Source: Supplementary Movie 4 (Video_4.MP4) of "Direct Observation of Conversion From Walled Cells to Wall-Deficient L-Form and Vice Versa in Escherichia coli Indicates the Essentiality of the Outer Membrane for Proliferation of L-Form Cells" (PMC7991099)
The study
The authors use a microfluidic device to film Escherichia coli switching between the walled rod shape and the wall-deficient state called the L-form, in hypertonic medium containing sucrose and Mg2+, under nitrogen unless otherwise stated.

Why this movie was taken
It accompanies the experiments on peptidoglycan staining in antibiotic-treated cells. Wild-type BW25113 cells are trapped under a 0.7 µm ceiling. Left panel: cefsulodin (+Cef), which targets the penicillin-binding proteins PBP1A and PBP1B. Right panel: penicillin G (+PenG), which inhibits the transpeptidase activity of penicillin-binding proteins. The frames are greyscale and look like phase contrast; no fluorescent stain is visible. The dark square-like structures are braces of the microfluidic plate, not cells. The printed clock (hour:min) runs from 00:00 to 04:20; 27 frames fit one every 10 min. Scale bar length is not stated for the movie; it is 5 µm in the related figure.

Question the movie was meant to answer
What happens to the cells over time under each antibiotic, and which part of the starting cell does each region of the later cell come from?

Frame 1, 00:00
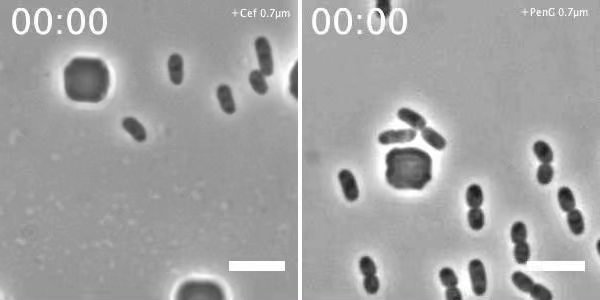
These E. coli cells still hold their walled rod shape, so the peptidoglycan sacculus laid down before treatment is still intact enough to set their form. This mesh lies between the inner and outer membranes and resists turgor. From other work, new strands enter the side wall through the Rod complex (RodA–PBP2) and the class A enzymes PBP1A and PBP1B, division septa are built by FtsW–PBP3, and finished polar caps are nearly inert.

Cefsulodin should remove the PBP1A/1B contribution, while penicillin G should block transpeptidase crosslinking more broadly. As hydrolases keep cutting, the wall should weaken; sucrose lowers the osmotic drive to burst and Mg2+ helps stabilise the envelope, so cells may survive wall failure. The test is where the wall yields, and whether old poles keep their shape.

The cefsulodin cells are mostly short single rods. Many penicillin G cells are deeply constricted pairs, caught late in division, which gives them a septal site as well as poles and side wall. One rod beside the brace has pale cytoplasm toward one end, possibly from plasmolysis or early damage. No cell has bulged or rounded. The 0.7 µm ceiling probably presses on them slightly and should make any later expansion spread sideways.

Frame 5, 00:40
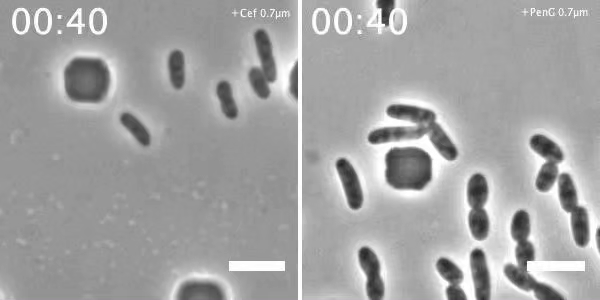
Both populations are still growing as walled rods, so the drugs have not yet stopped envelope expansion. Cefsulodin cells lengthen by roughly a third, and at least one forms a shallow midcell waist, suggesting that the Rod complex and at least early division still work with PBP1A/1B inhibited. Penicillin G cells lengthen more, one single rod by about two thirds, but the fields differ in their starting cells, so this may not be a drug effect.

Several penicillin G pairs also widen into plump ovals, probably because weakened crosslinking lets turgor stretch the side wall, or because Rod-complex control of width is slipping. Most of their deep constrictions persist for 40 minutes without clear separation, consistent with slowed septal completion or daughter splitting. One pair, the one below the lone rod, instead loses part of its waist, which widens from about 60% to 70% of body width after 00:20. Its septum was probably still unfinished and is giving way to turgor. Another pair bends at its narrow junction as its halves lengthen.

The pale rod beside the brace also elongates, so early lethal damage is now unlikely. Poles remain rounded caps, and no cell has bulged or lysed.

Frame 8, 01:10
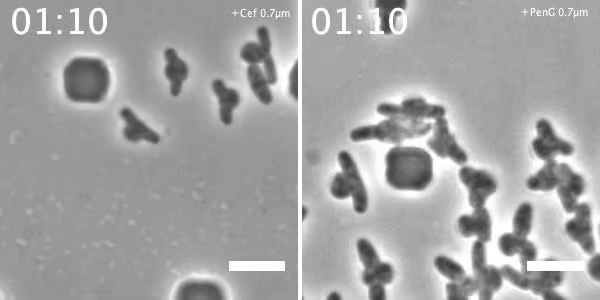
The sacculus is now failing locally in both populations, and turgor pushes the cell body out through the gaps. Between 00:50 and 01:10, most cells extrude lobes as phase-dense as the rods, so cytoplasm is entering them. Breaches lie mainly along the side wall near midcell; the cefsulodin rod with a waist bulges there. Many penicillin G pairs bulge from the middle of each half, but the pair whose waist had been widening yields exactly at its old constriction: a collar swells around it at 01:00 and becomes two lobes on opposite sides by 01:10. Both future and current division sites can therefore give way, probably because hydrolases outpace crosslinked synthesis there; other work links β-lactam bulging to assembled divisomes.

Old poles persist as caps on arms that narrow as lobes enlarge, consistent with cytoplasm draining outward and stretched wall recoiling. Thus old poles form the protrusions, while the lobes arise from midcell or the septal site. One cefsulodin neighbour and one penicillin G half remain unbulged, so timing varies.

The pale rod beside the brace broadens and becomes paler, so I dismissed serious damage too early; it may be leaking or flattening.

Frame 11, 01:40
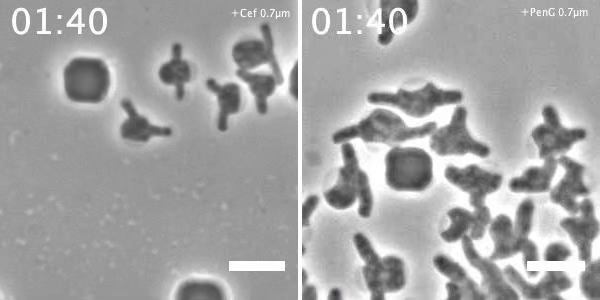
The cells are now moving most of their contents into the wall-deficient lobes. Lobes spread sideways under the ceiling while the rod remnants thin into arms, best seen in the cefsulodin cell with a central disc between two opposite arms, which are now only about half the width of the starting rod. Rounded old poles still cap many arms, so polar wall probably keeps its shape while midcell supplies the expanding body. The unbulged cefsulodin neighbour has bulged too, by about 01:20, but one penicillin G half remains a rod.

Several penicillin G bodies become scalloped. One lobe turns crescent-shaped, with a faint outline across its hollow, and another body gains a round pale inclusion. Under cefsulodin, a faint rim also appears beyond one side of the central disc by 01:30–01:40, so both drugs permit this separation. The cytoplasm has probably pulled away from an outer membrane still spanning the gap, enlarging the periplasm; the inclusion may be a related vacuole. Phase contrast alone cannot identify these membranes.

The pale rod beside the brace is dense again around a broad lobe, so my suggestion of leakage now looks wrong; temporary plasmolysis or flattening fits better.

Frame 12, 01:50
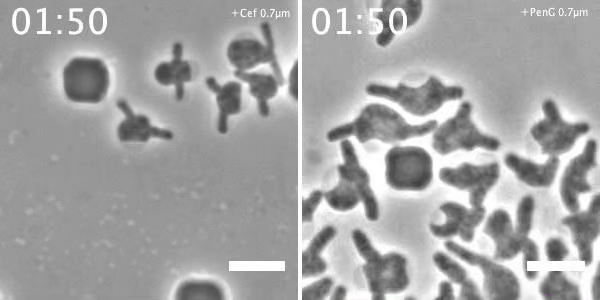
The wall-deficient bodies are remodelling quickly while the walled arms hardly change, so within ten minutes the membrane-bounded lobes behave as far more deformable than the old poles. In penicillin G, the crescent lobe's hollow becomes a deeper, rounder bite, and the long cell above the brace gains a notch spanned by a faint arc. The cytoplasm has probably retracted from an outer membrane that stays extended, enlarging the periplasm. Under cefsulodin, the central-disc cell's pale pocket becomes clearer, and faint rims lie beyond the flattened edges of the lower and upper-right cells, so the change is spreading through both fields.

Some indentations are temporary: the pale inclusion disappears and a stepped neighbour smooths into a bent, V-shaped body. The inclusion was therefore not a stable vacuole; it may have been a periplasmic pocket that opened or refilled.

The cefsulodin cell with a central disc now shows clear lobes on both sides of its rod axis, suggesting that residual wall still crosses midcell. The penicillin G half noted earlier remains rod-shaped.

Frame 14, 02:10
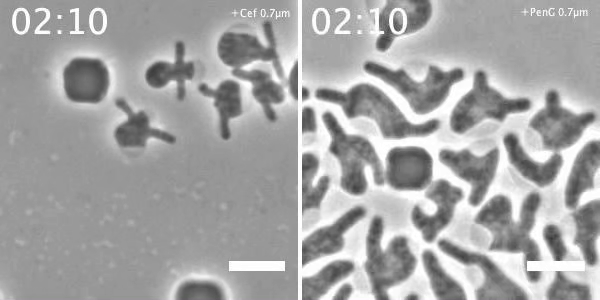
The cytoplasm and outer boundary of many wall-deficient bodies are now separating, turning earlier notches into large, pale, membrane-bounded compartments. Above the brace, one penicillin G cell develops a round pocket by 02:00; by 02:10 its dense body arches around a broader, lens-shaped compartment. Two neighbours carry similar pockets facing each other. These are probably expanded periplasm, with the dense edge marking the inner membrane and the faint rim the outer membrane. The lower cefsulodin cell's pale cap also enlarges, so both drugs permit this state.

Because several dense bodies are also expanding, cytoplasmic shrinkage alone is unlikely. Excess outer membrane growth, or water following solutes into the periplasm, could help, but neither is measured here. Pockets now mostly persist, unlike the temporary inclusion seen earlier.

Capped arms keep their width while their angles change: left of the brace, a penicillin G lobe extends alongside one arm, leaving a cleft. This supports retained polar wall joined by a pliable midcell-derived body.

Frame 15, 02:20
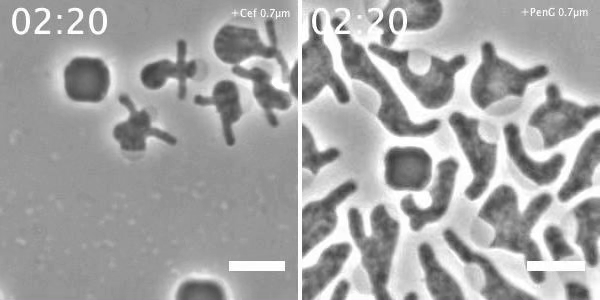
The compartments are rounding up, as expected if membrane tension shapes a fluid-filled space with little wall support. In penicillin G, the V-shaped cell above the brace turns its open notch into a nearly circular pale pocket, and its disc-like neighbour keeps a sharp, lens-shaped one. Probably the outer membrane bounds their free side and the inner membrane the cytoplasmic side. In cefsulodin, the central-disc cell's existing pocket grows clearer, and the lower cell gains a new one near its arm junction. The upper-right cell's pale cap persists, about as deep as before, beside a still nearly flat dense edge, so cytoplasm and outer boundary grow outward together there.

Bodies deform within ten minutes while their arms mainly pivot: the penicillin G crescent beside the brace becomes a J as its broad lobe draws out, and the long cell above swings sharply. The cell left of the brace has vacated its place. Neighbours on that side shift with it and no ghost is visible, so crowding or flow probably displaced it, although lysis cannot be excluded.

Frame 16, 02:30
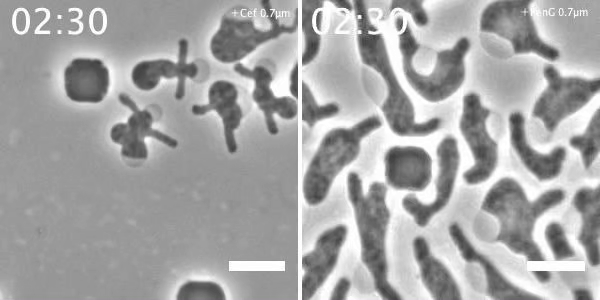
The wall-deficient bodies are becoming lobed while many pockets persist, suggesting that the cytoplasm is being reshaped inside a looser outer envelope. In cefsulodin, the lower cell's dense body divides into rounded lobes still joined together, with enlarged pale caps at two edges. The central-disc cell draws its lobe onto a longer neck and carries a clearer round pocket on the opposite side. The upper-right cell keeps its pale cap, and its body now narrows to a tapered bridge before meeting its two thin arms. Probably there is more membrane than a smooth body needs; other work links excess membrane to L-form proliferation, but no piece separates here.

In penicillin G, the V-shaped body curves more tightly around its round pocket. Its two-armed disc neighbour apparently shifts and rotates with arm and pocket intact, leaving a cell-free space. A dense cell also moves in beside the brace, so displacement now better explains the earlier vacancy than lysis. Arms stay narrow and capped, as expected if polar wall persists.

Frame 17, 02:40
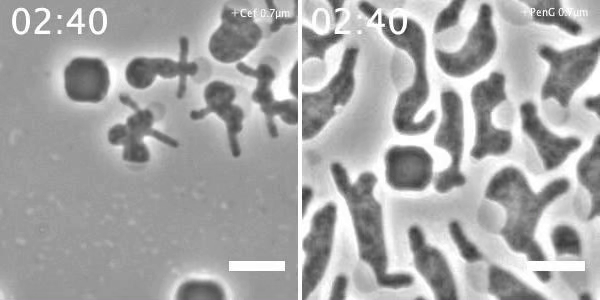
Cytoplasm now separates from polar arms in both fields. In cefsulodin, the upper-right body was joined to its two arms by a dense tapered bridge at 02:30; ten minutes later it has a rounded face, and pale material fills the gap to the arm junction. The midcell-derived body has probably sealed off from the old poles, perhaps still inside a shared outer membrane. In penicillin G, one arm below the brace appears separated from its body, with a pale compartment between them. A bridge too thin to resolve is possible in either case.

Elsewhere the penicillin G cytoplasm is reshaped around its compartments, leaving thin necks. The cell beside the brace straightens and thins to a bridge next to a deep bright notch, with a small two-lobed foot beyond. The next cell becomes C-shaped around a smaller, rounder pocket as its lower end broadens. A bent cell farther from the brace spreads into a triangle with a faint rim along its formerly convex side, so compartments can form at new places.

Several penicillin G cells shift together, arms intact, favouring crowding or flow. The other cefsulodin lobes stay joined, and the lower cell's bottom cap shrinks.

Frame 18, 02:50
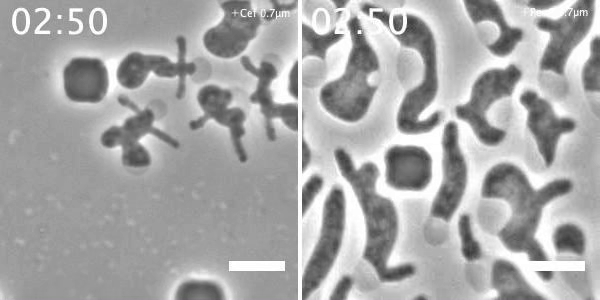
The penicillin G bodies keep redistributing cytoplasm, but the fate of the thin bridge beside the brace is unresolved. The footed cell is replaced by a smooth, tapered one with a pale round compartment at its blunt end. Its area continues the footed cell's growth, so the foot may have flowed back through the bridge. However, the broad cell just below has also left its place, and its narrow capped tip resembles the new cell's, so that neighbour may have moved in. The bent cell that had become a triangle now shows a stubby cap, a side arm and a drawn-out point, as its faint rim shrinks.

The C-shaped cell rotates and bows around a larger pocket, with two short stubs on its outer side, probably old poles left behind as the midcell-derived body expands. The large cell below also arches further around its growing pocket. The separated arm remains apart beside its pale compartment for a second frame, which makes pinching-off more likely but does not prove it.

In cefsulodin, the upper-right body moves clear of the arms it parted from, which favours full separation, while capped arms on the other cells persist.

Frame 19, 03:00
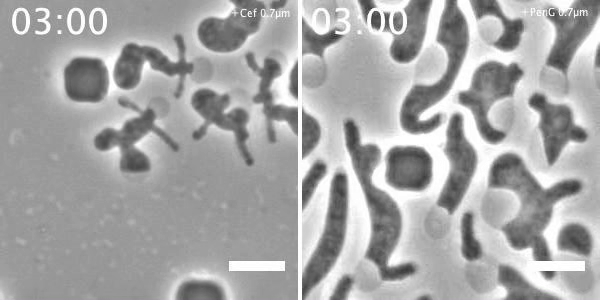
The penicillin G cytoplasm can swell back across a compartment while the capped arms hold their form. The C-shaped cell's upper body fills out, confining its pocket to the lower side, yet both outer stubs persist, which strengthens the case that they are old poles on a midcell-derived body. The tapered three-ended cell now shows a faint round outline inside its body, possibly a periplasmic pocket overlapping the cytoplasm or an internal vesicle.

The broad cell with the small bright inclusion, above the brace, has left its place within ten minutes. Lysis is possible, but no ghost remains, and a rounded end nearby could be this cell displaced. Below the brace, the separated arm stays apart for a third frame beside an enlarged pale compartment, so a lasting division of cytoplasm looks more likely.

In cefsulodin, the lower cell's lobes stand out on clearer necks without separating. The upper-right body stays dense after losing its arms, bending into a bean shape as it moves out of the field.

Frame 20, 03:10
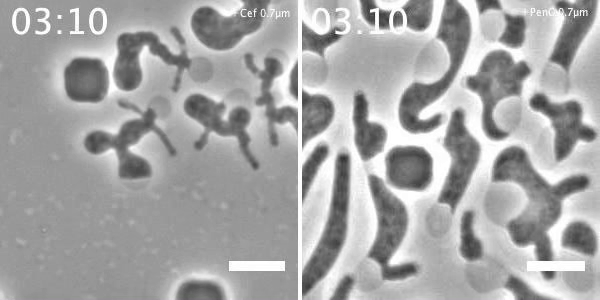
One penicillin G cell now divides its cytoplasm without a visible septum. The long cell beside the brace was continuous at 03:00; ten minutes later its midcell-derived body has parted into two tapered ends. The upper piece keeps one narrow arm and a lobe, and the lower keeps the bent arm at its far end, so each probably inherits an old pole. A faint strand spans the gap, perhaps outer membrane or a very thin tether, so complete separation of the envelopes is unproven. The upper piece has moved away from the lower, so stretching past the brace probably helped a soft, membrane-rich neck pinch, though division proteins cannot be excluded.

The separated arm below the brace remains apart for a fourth frame, favouring lasting scission there too. The three-ended cell loses its internal outline, so that was a transient pocket or vesicle. In cefsulodin, the lower cell's side lobe rounds up on a narrow neck but stays attached.

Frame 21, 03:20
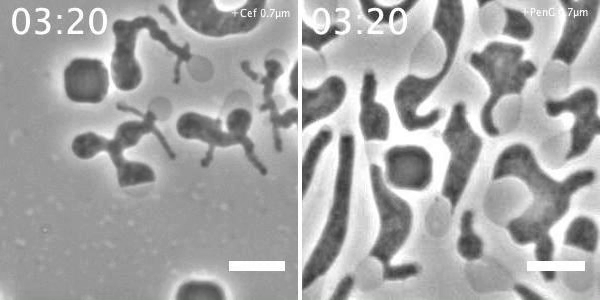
The penicillin G cell that split beside the brace now shows that its cytoplasm divided while an outer layer still joins the halves. The upper piece's pointed end has retracted to a blunt, almost flat face, the gap has widened, and a faint edge still runs to the lower piece's tip. Probably the inner membrane resealed and recoiled inside a shared outer membrane, so this is not yet full cell division. My tether idea now looks less likely than a continuous sleeve.

Below the brace, the separated arm's inner end swells into a round lobe while its capped end stays narrow, as expected if only the old pole keeps wall support. The long curved cell thins its neck beside its broadening pocket without breaking, and the three-ended cell bends around a large pale compartment.

In cefsulodin, polar arms are breaking away. The former central-disc cell loses its upper arm, which lies nearby as a small rod while a short stub remains on the cell. One arm of the right-hand cell is also divided from its stub by a pale gap. Arms left with little wall or cytoplasm at their bases probably snap or pinch there. The two-lobed cell's pale dome enlarges over one lobe.

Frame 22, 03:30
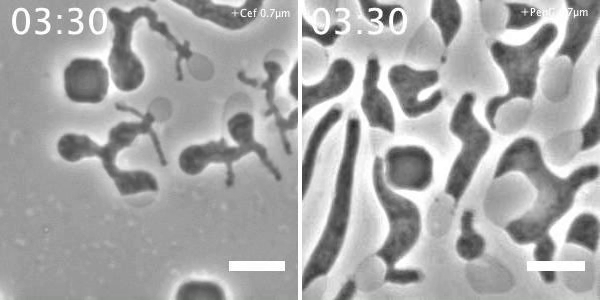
A second penicillin G cell body now splits its cytoplasm, at the thin neck I had been following. The long curved cell was continuous ten minutes ago; its upper part now ends in a sharp point, its lower part has contracted into a compact body with a side arm, and a tiny dense bead remains on the faint line between them. Such a bead is what a stretched membrane tube leaves when surface tension pinches it, so scission here probably needs no septum. In other work with this kind of device, L-forms in penicillin G or cefsulodin still divided after FtsZ depletion (PMC11589767), although this movie cannot show what acted here. Pale material still fills the gap, so a shared outer membrane may join the pieces.

The pair split earlier beside the brace stays divided, and the separated arm's lobe becomes rounder. Above, the broad cell with two stubs draws into a Y as one upper end lengthens, showing continued cytoplasmic flow.

In cefsulodin, the right-hand cell's parted arm swings closer to its stub, but a pale gap still divides them, so the cytoplasm has probably stayed separate. Lobes and pale domes otherwise persist.

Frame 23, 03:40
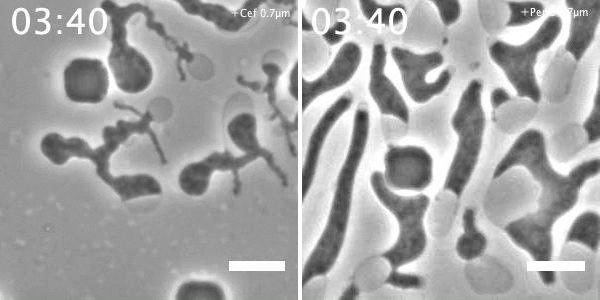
The penicillin G envelope that joined the first split pair has probably now parted too. The lower piece's tip retracts along the brace and rounds up, while the upper piece keeps its pale compartment, which now ends at the brace and no longer funnels toward that tip. Loss of tension after the link broke would explain this recoil, though the brace could hide a thin remnant. The lower piece's body also pushes out a new corner below the brace, away from any original pole, while a thin neck still holds its bent polar arm.

Another cytoplasmic split appears in the Y-shaped cell: its hooked foot is now a small separate piece across a pale compartment, and the main body tapers to a point. Scission is not inevitable, because the large arching cell's narrow junction with its lower arm fills back in.

Two long penicillin G arms show clearer pale caps no wider than the arm, so cytoplasm has probably drawn back inside a polar envelope that keeps its form.

In cefsulodin, lobes swell on thinner, beaded necks but stay attached, as expected if tension drives pearling of wall-poor tubes.

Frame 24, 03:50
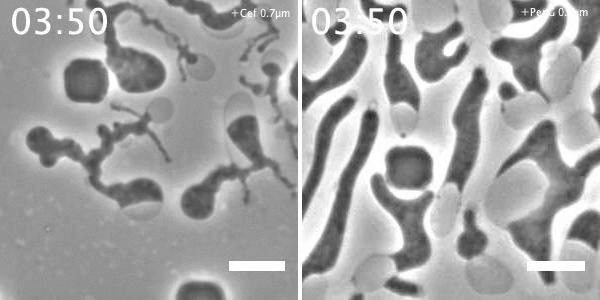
The penicillin G pieces now relax as separate bodies, which strengthens the case that the first split pair parted completely. The upper piece moves clear of the brace, and its pale compartment closes into a smooth, rounded sac carrying one tiny dense bead at its tip. The bead is probably cytoplasm trapped in the broken tether, and no strand now leads to the lower piece, so the brace is no longer hiding a link. The lower piece now loses its bent polar arm: the thin neck breaks, and the arm stays as a short rod against the pale compartment. The new corner on the opposite side lengthens into a slender end, so a narrow, rounded tip can also form from wall-poor body. The hooked foot shed by the Y-shaped cell rounds up within ten minutes, as expected for a resealed, wall-poor fragment.

In cefsulodin, the lobe beside the brace broadens markedly while its stalk stays thin, through growth, inflow or flattening. The right-hand two-lobed cell's upper lobe flattens beneath an enlarged pale cap as its other lobe swells, suggesting that cytoplasm shifts between connected lobes. The arm parted from its neighbour rounds its inner end into a bead, as expected after resealing.

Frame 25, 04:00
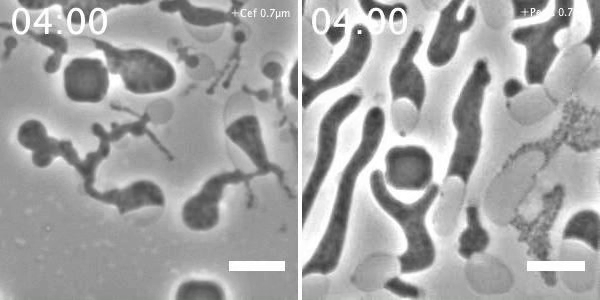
One penicillin G cell has lysed, the first clear lysis of a cell body here. The large arching cell was phase-dense at 03:50; ten minutes later it is a pale, granular ghost, with its main body and lower arm both emptied. The inner membrane probably ruptured and soluble cytoplasm escaped, leaving aggregates and membrane debris. The arm's loss fits cytoplasm still continuous with the body, so old polar wall can hold shape without preventing lysis. Its large pale compartment keeps a smooth outline, supporting a separate membrane boundary, while the nearby shed fragment stays dense, as expected if it had sealed independently. The trigger is unknown. Since lysis can leave a ghost, the earlier disappearances look more like displacement.

The Y-shaped cell's pointed tail retracts to a blunt face, consistent with recoil after scission.

In cefsulodin, the thin remnants fail while the bodies survive. The beaded chain between the brace lobe and the former central-disc cell is gone, that cell's last long arm is reduced to a few grains, and the right-hand cell's stalk pales beside a rounded dense lobe. The brace lobe becomes mottled but stays dense. Cytoplasm sealed into large lobes probably outlasts that left in the tubes.

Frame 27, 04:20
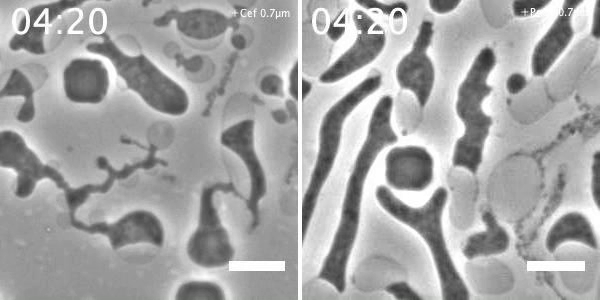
The wall-deficient bodies are still pliable, while cefsulodin cells keep losing their polar arms. In penicillin G, the lower piece of the cell that split beside the brace is now itself Y-shaped and draws its trunk into a long tail, pulling clear of its shed arm and pale compartment. Its two narrow upper ends are not original poles: one is the recoiled tip from the 03:10 split and the other grew out of the body after 03:30. A slender rounded end is therefore not proof of old polar wall; only continuous tracking shows its origin. The long cell to its right becomes scalloped, probably because the inner membrane has retracted locally.

The lysed cell's granules disperse, yet its large compartment rounds up. That compartment probably has its own sealed membrane boundary, released from the shape of the collapsed body.

In cefsulodin, the mottled lobe beside the brace extends into a dense, smooth body, arguing against incipient lysis. The two-lobed cell's wedge gains a thick tail as cytoplasm redistributes, leaving only a fine link to the flask-shaped lobe below, and a short arm near that link disappears. The branched cell's long arm also goes after 04:10, leaving a small fragment, so it probably broke or emptied.

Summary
The peptidoglycan sacculus makes *E. coli* a rod, and turgor reshapes the cell once this mesh yields. Under both drugs, cells first kept growing as rods (00:00–00:40). By 01:10 most had bulged, mainly through the side wall near midcell but in one pair at its old constriction, probably where hydrolases outpaced crosslinked synthesis. By 01:50 the midcell-derived bodies held much of the cytoplasm, between narrow capped arms.

Pale pockets, probably enlarged periplasm bounded by outer membrane, appeared under both drugs by 01:30–01:40 and often persisted. The bodies kept enlarging, so growth outlasted the rod form. Cytoplasm separated in both fields. In cefsulodin, a body sealed off from its arms at 02:40, another cell shed an arm at 03:20, and thin links and arms broke or emptied from 04:00 while large lobes survived. In penicillin G, an arm parted at 02:40, bodies split at 03:10, 03:30 and 03:40, and one cell lysed at 04:00.

This movie has no control without Mg2+, but in the companion penicillin G movie most low-Mg2+ cells are ghosts by 04:30 while high-Mg2+ cells mostly stay dense, so Mg2+ helps survival.

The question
The movie answers the question well for early times and only partly later. It shows rods (00:00), bulging bodies with arms (01:10–01:50), then lobed bodies with pale pockets (02:50–04:20).

Early continuity shows that arms come from the original ends and expanding bodies from the wall near midcell. The cefsulodin central disc with two opposite arms at 01:50 is the best example. In penicillin G pairs, many bodies arise from the middle of each half, and one from the septal site.

Late shape is a poor guide to origin. In the penicillin G cell that split at 03:10, the lower piece shed its polar arm by 03:50, and the two slender upper ends it shows at 04:20 are a scission tip and a new outgrowth. Whether arms keep old peptidoglycan is inferred, because no stain is visible, and pale pockets cannot be assigned to one starting region. Displacement leaves some penicillin G identities uncertain, including the cell beside the brace at 02:50.

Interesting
1. Cefsulodin arms thin far more than penicillin G arms: to about half the rod width by 01:40 and about a quarter by 03:40, whereas many penicillin G arms stay near 70% at 02:40. A companion cefsulodin field that began with many constricted pairs also made thin, beaded arms, so starting stage is unlikely to be the whole cause. Residual wall may keep a tube open differently under the two drugs. I am confident of the difference, less so of the cause. Pulse-chase D-amino acid labelling with osmotic shifts would test it.

2. The pale pockets enlarge beside growing cytoplasm, and one rounds up after its cell lyses (04:00–04:20). Outer membrane growth or solute-driven water entry could inflate a separately sealed compartment. I am fairly confident that it has its own boundary, less so of its identity. Inner and outer membrane reporters, periplasmic mCherry and altered lipid synthesis would test this.

3. Necks break without a visible septum under both drugs, once leaving a bead (03:30). In other work, FtsZ-depleted L-forms still divided in penicillin G and cefsulodin, and fosfomycin L-forms divided at almost no flow (PMC11589767), so membrane mechanics is a plausible driver. I am confident of cytoplasmic separation, and less sure what acted here or when the outer membrane parts. Dual membrane reporters and FRAP across necks would test it.

